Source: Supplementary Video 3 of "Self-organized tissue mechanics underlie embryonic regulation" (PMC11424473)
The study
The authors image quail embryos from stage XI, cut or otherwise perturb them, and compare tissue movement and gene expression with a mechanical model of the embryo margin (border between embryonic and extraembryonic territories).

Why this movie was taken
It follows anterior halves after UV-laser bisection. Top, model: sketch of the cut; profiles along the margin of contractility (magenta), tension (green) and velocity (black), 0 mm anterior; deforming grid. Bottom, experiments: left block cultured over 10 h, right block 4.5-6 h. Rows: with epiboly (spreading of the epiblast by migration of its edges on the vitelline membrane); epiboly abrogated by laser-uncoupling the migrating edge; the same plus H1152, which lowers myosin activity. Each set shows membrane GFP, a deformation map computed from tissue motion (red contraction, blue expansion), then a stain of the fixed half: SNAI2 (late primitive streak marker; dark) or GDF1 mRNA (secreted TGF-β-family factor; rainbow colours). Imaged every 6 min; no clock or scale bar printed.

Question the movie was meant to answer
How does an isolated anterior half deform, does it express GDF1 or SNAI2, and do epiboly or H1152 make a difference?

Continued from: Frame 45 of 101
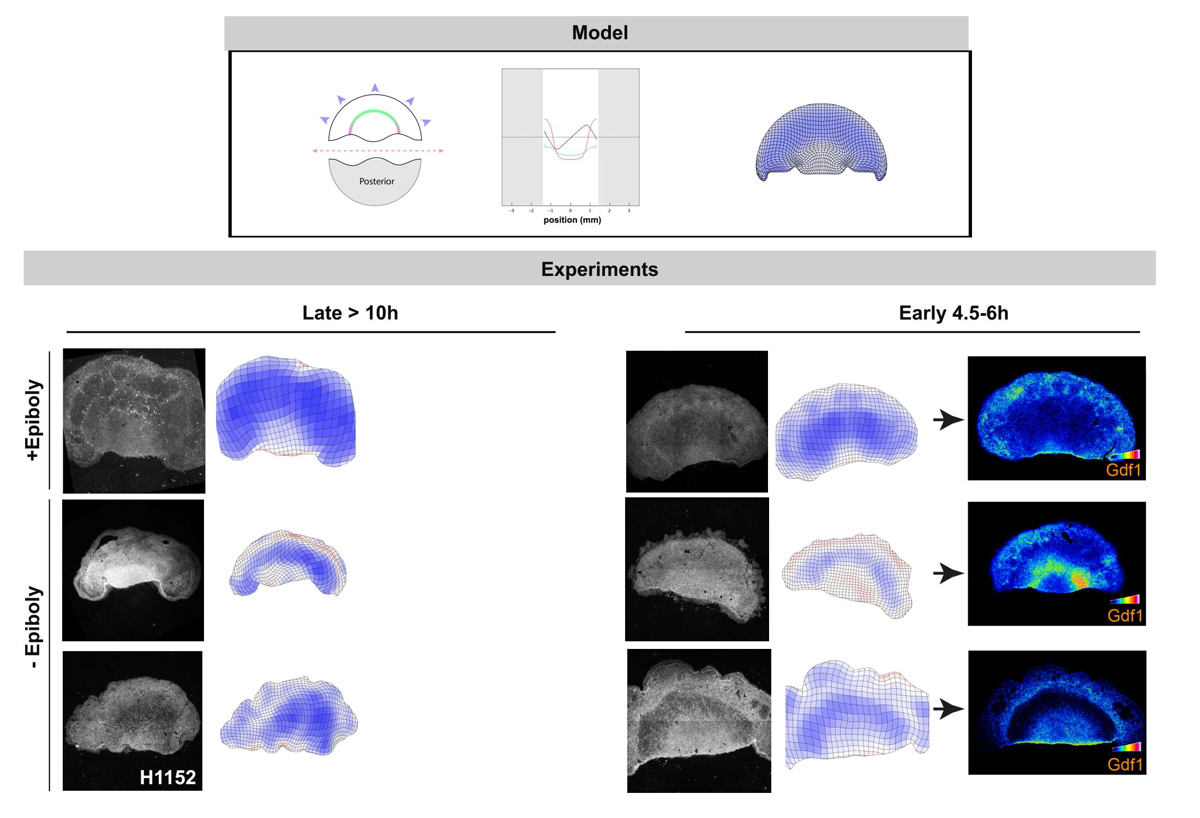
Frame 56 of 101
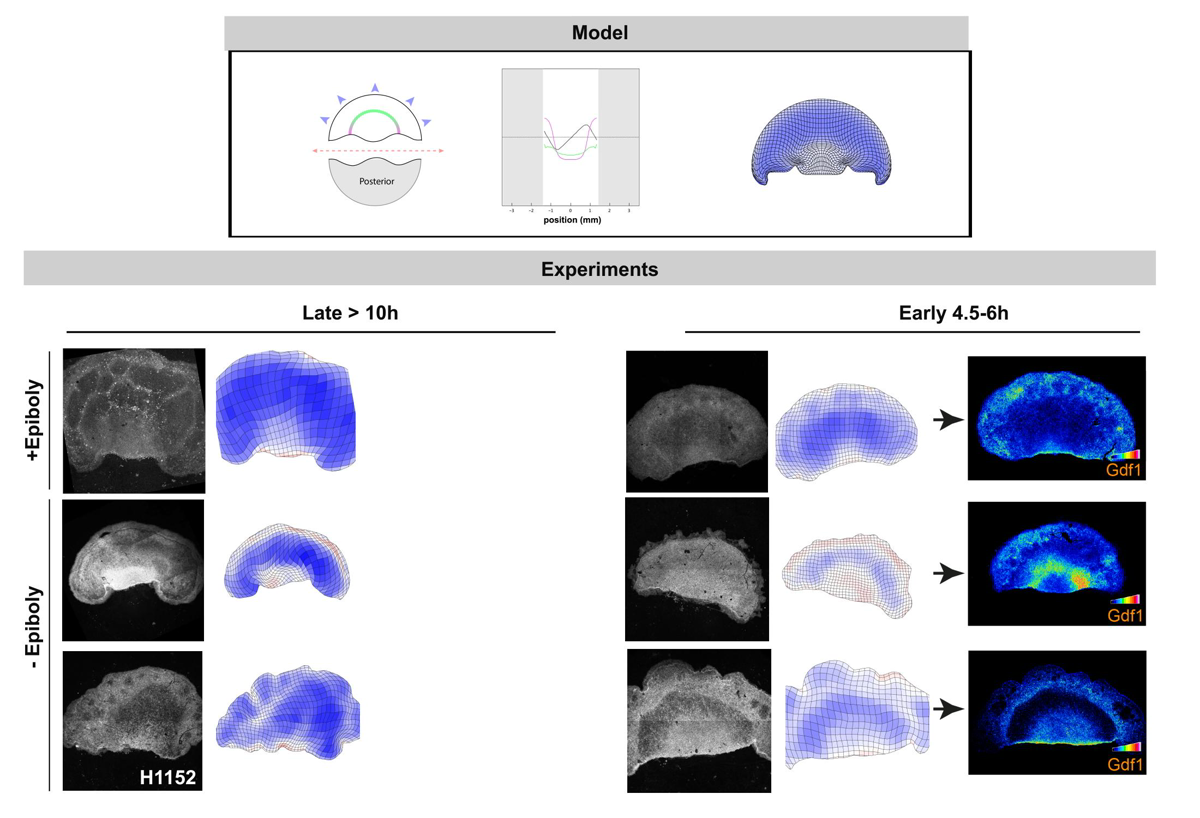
The late uncoupled half strengthens a faint contraction beside its cut into a distinct patch in the embryonic tissue, toward one end. The compacted patch on its strain map grows about fivefold over these 66 minutes, while the expansion arc deepens around it and the cut ends curl further inward. This fits a margin beginning to contract and draw in tissue, although the model compacts both ends symmetrically. The anterior opening shrinks but persists, so healing is incomplete. Without its SNAI2 stain, this patch cannot be called a streak.

With epiboly, edge migration probably keeps stretching the extraembryonic tissue; expansion encroaches on the flanks of the nearly unstrained centre, with only a thin contracted line along the cut. The H1152 half also keeps expanding and its centre dims in membrane GFP, perhaps by thinning. It too contracts, in a narrow band hugging the middle of its cut edge, with a total so far similar to the uncoupled patch. Contraction beside the cut therefore occurs in all three late halves and may partly be a response of the wounded edge; the untreated uncoupled half differs in having a compact patch set off the edge and toward one end. The early halves remain at their endpoints.

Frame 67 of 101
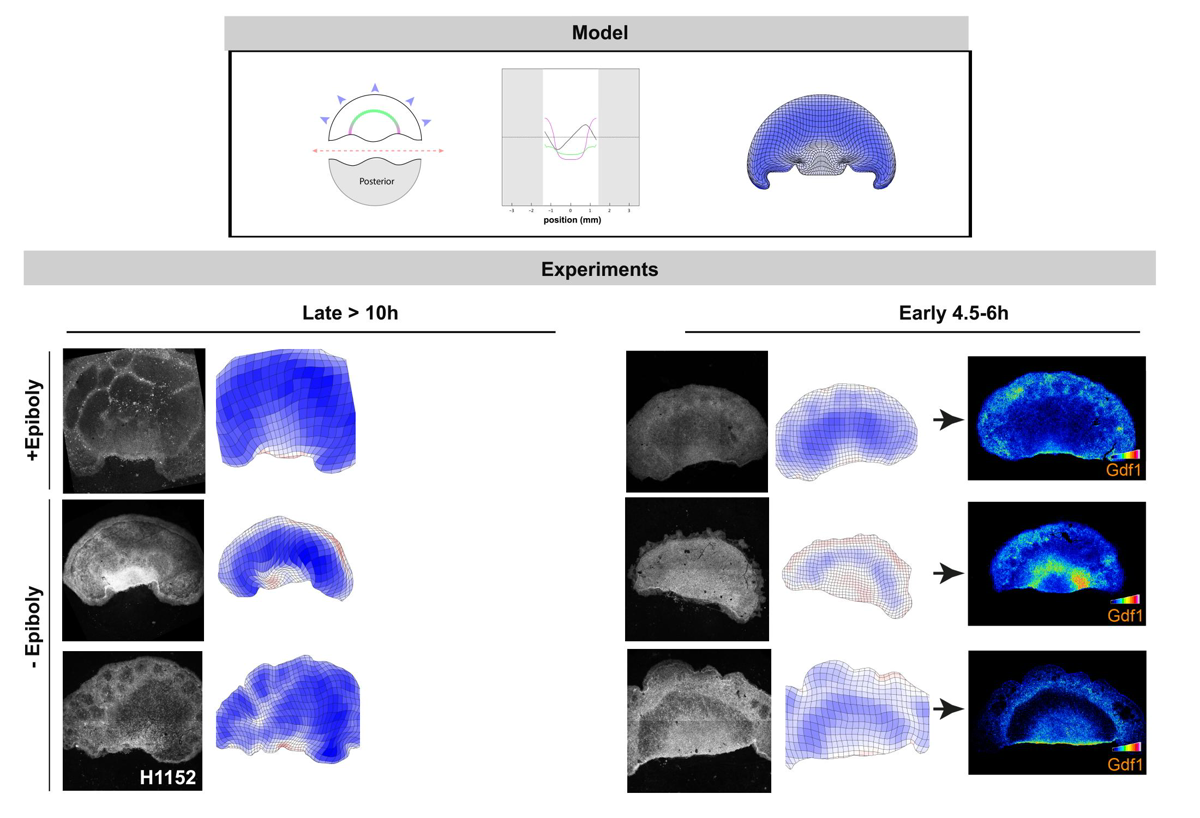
Contraction in the late uncoupled half is strengthening. Over these 66 minutes or so, the compacted patch beside the cut grows by about half in area and doubles in total strength, staying off-centre toward one end, while the expansion arc deepens and closes in around it. The tissue is probably flowing toward one dominant contractile site, unlike the model's symmetric pair; one end may have gained an advantage through small differences in cut position or starting contractility. The last anterior opening closes about midway through the interval, and the patch keeps growing after the sheet is rejoined to its rim. It is still unknown whether it expresses SNAI2.

With epiboly, stretching invades the flanks of the embryonic centre, leaving a narrower unstrained wedge. Dim extraembryonic domains bounded by bright seams grow clearer, probably thinned tissue between thicker cords or folds.

The H1152 half expands almost throughout, and rounded dim patches sharpen in its periphery, perhaps local thinning. Contraction along the middle of its cut edge also widens, somewhat weaker than in the uncoupled half and still confined to the edge. Lowered myosin activity thus leaves some contraction, or the wounded edge may bunch passively as the tissue behind it spreads.

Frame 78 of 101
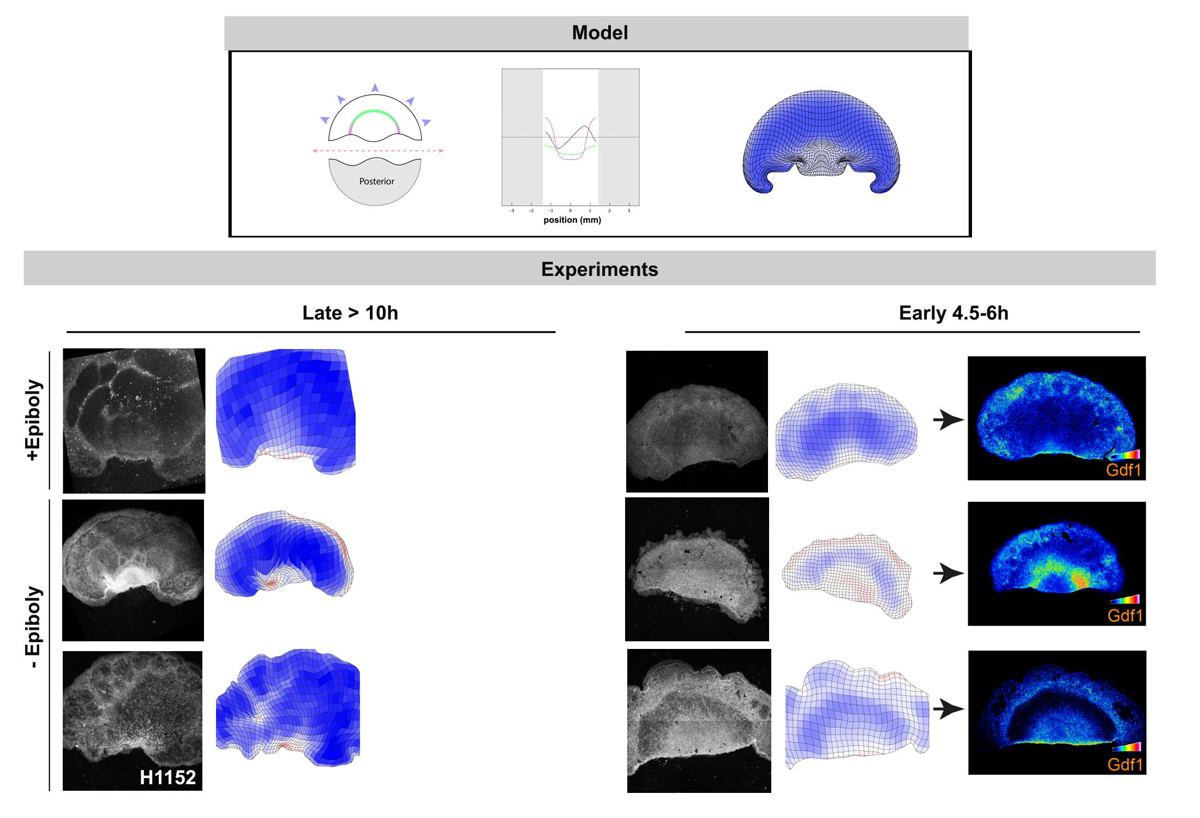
The uncoupled half is concentrating contraction into one site, consistent with myosin-driven convergence that sustains itself. Over these 66 minutes, the patch beside the cut shrinks slightly while its peak compaction about doubles, clearly nearer one end. Expansion pushes inward behind it, so the remaining low-strain embryonic tissue becomes a narrow strip. Membrane GFP retracts into a brighter, more compact zone bordered by cords around dimmer, rounded domains, probably because cells there are packed or thickened while neighbouring tissue thins. Sharpening continues after the rim has healed, so restored edge pull, if any, does not reverse it. Whether the patch is a streak still depends on SNAI2.

In the model, both margin ends compact and curl inward, so the real tissue's asymmetry persists.

With epiboly, the half mainly keeps stretching, narrowing its unstrained wedge; the contracted line along the cut does not focus. The H1152 half remains broadly expanded, but the contraction at its cut edge keeps growing and nearly equals the uncoupled patch in total. It stays a wider, flatter band along the middle of the edge, so shape and position distinguish the two better than the amount of contraction.

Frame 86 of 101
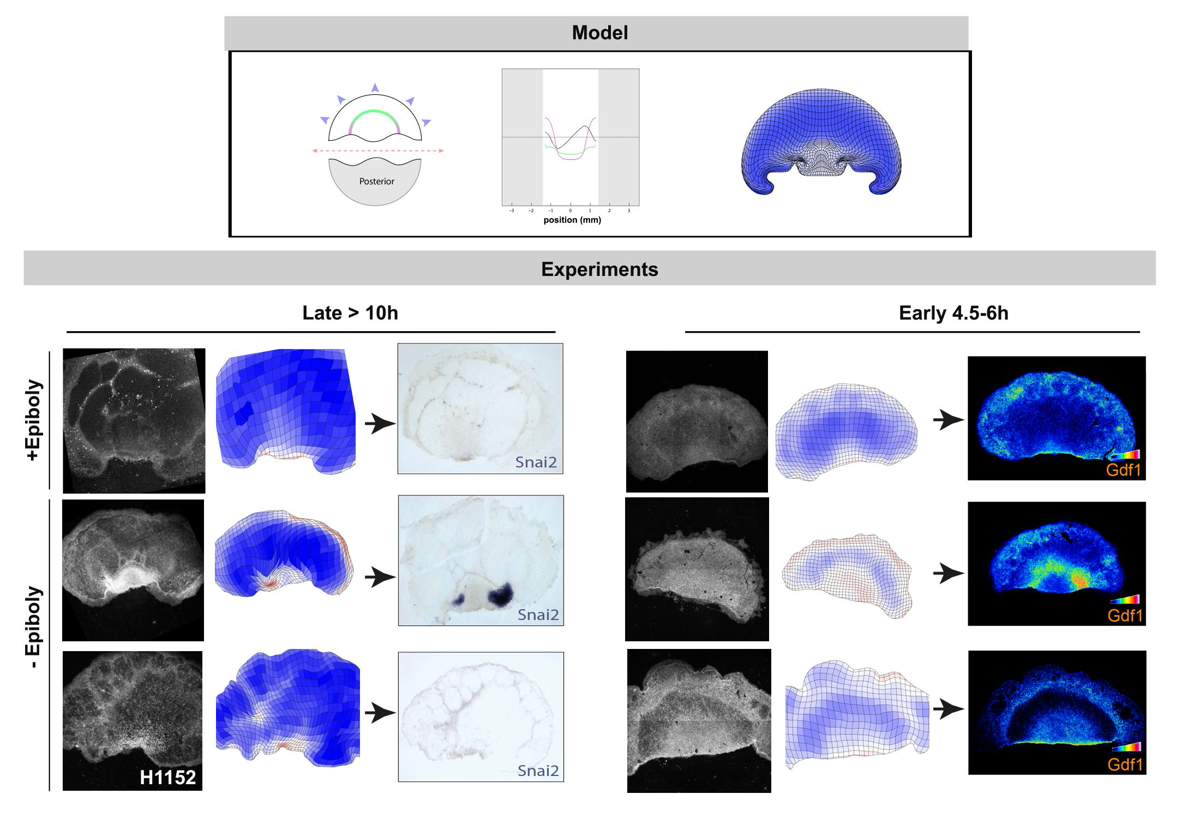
Releasing the anterior half from epiboly appears to let it start primitive streak formation, provided myosin stays active. In the fixed late uncoupled half, SNAI2 marks two separate foci beside the cut, one large and one small, flanking the embryonic tissue near its two ends. The half with epiboly shows only faint background, and the H1152 half shows no SNAI2 focus although its cut edge contracted, so contraction there is not enough for streak fate. Probably, lower edge tension allows margin contraction, which sustains GDF1 and then streak fate. Both markers appear only in uncoupled, untreated halves, though these are different embryos.

The pair of foci resembles the model's two contractile ends, although the strain map shows only one clear site; the second may have contracted weakly. The larger SNAI2 focus appears opposite the strongest contraction as displayed. The other two late stains line up with their live halves without mirroring, but in this one the small cord-bounded domains fit the live half about as well when mirrored, so a flip at mounting remains possible; otherwise expression does not scale with contraction.

The live halves change very little, with contraction sharpening slightly before they reach their endpoint at about 8 h.

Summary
In an isolated anterior half, contraction beside the cut competes with the outward pull of crawling edge cells; a similar contest sets embryo size in intact chick embryos (PMC12137940). With epiboly, that pull stretches the extraembryonic tissue throughout: an expansion arc appears within about 1 h and later invades the flanks of the embryonic centre, and contraction stays a thin line along the cut. Uncoupling weakens early expansion, but the edges heal. The early uncoupled half rejoins its rim within about an hour, is apparently recut at about 1.3 h and largely heals again; the late H1152 half rejoins by about 3.3 h, and the late uncoupled half between about 3 and 6 h. By about 4 h, weak contraction spreads beside the cut in the early uncoupled half, toward the end where its fixed stain shows the GDF1 peak. In the late uncoupled half, a patch faint at about 3.5 h is distinct by 5.5 h and sharpens until live imaging ends at about 8 h; its stain has two SNAI2 foci. H1152-treated halves expand broadly without comparable marker expression, although the late one contracts in a band along its cut edge. This supports a margin in which myosin contraction and GDF1 probably sustain each other once tension falls. Times assume 6 min per frame; the late label says over 10 h.

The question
The movie answers partly. With epiboly, the half mostly expands, with only weak, patchy GDF1, a thin signal along the cut, and no SNAI2 focus. Without epiboly, it forms a compact contraction off-centre beside the cut, with a GDF1 arc (stain from frame 45, shown in 56) and two SNAI2 foci (86). With H1152 as well, it mainly expands, contracts along the cut edge, and shows neither marker pattern. Frames 44, 56 and 86 show the deformation differences best. So both epiboly and myosin activity matter in these examples, but contraction at the cut does not by itself predict SNAI2. The movie shows one embryo per condition and marker, with endpoint stains only, so it cannot establish reproducibility or whether contraction precedes GDF1.

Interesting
1. The late uncoupled half keeps concentrating contraction after healing to its rim. A temporary release of tension might suffice to start a self-sustaining centre. Confidence is moderate, because restored pull was not measured. Re-cutting the edge at different times and measuring recoil would test this.

2. The larger SNAI2 focus lies opposite the strongest mapped contraction in that half. Flipping during mounting, or fate not scaling with accumulated strain, could explain it; the other late stains are not flipped, but the cords in this one fit about as well mirrored. Confidence in the mismatch is low. Landmark dyes, or live GDF1 and myosin reporters, would decide.

3. The late H1152 half expands two to three times faster once its rim gap closes, and by 8 h its cut-edge contraction nearly matches the uncoupled patch in total, yet it makes no SNAI2 focus. Returning edge pull on a softened sheet could drive the first; residual myosin or passive bunching of the wounded edge the second. Confidence is high in both patterns, low in the causes. Repeated edge cuts, H1152 on intact-edge halves and myosin imaging would separate these.

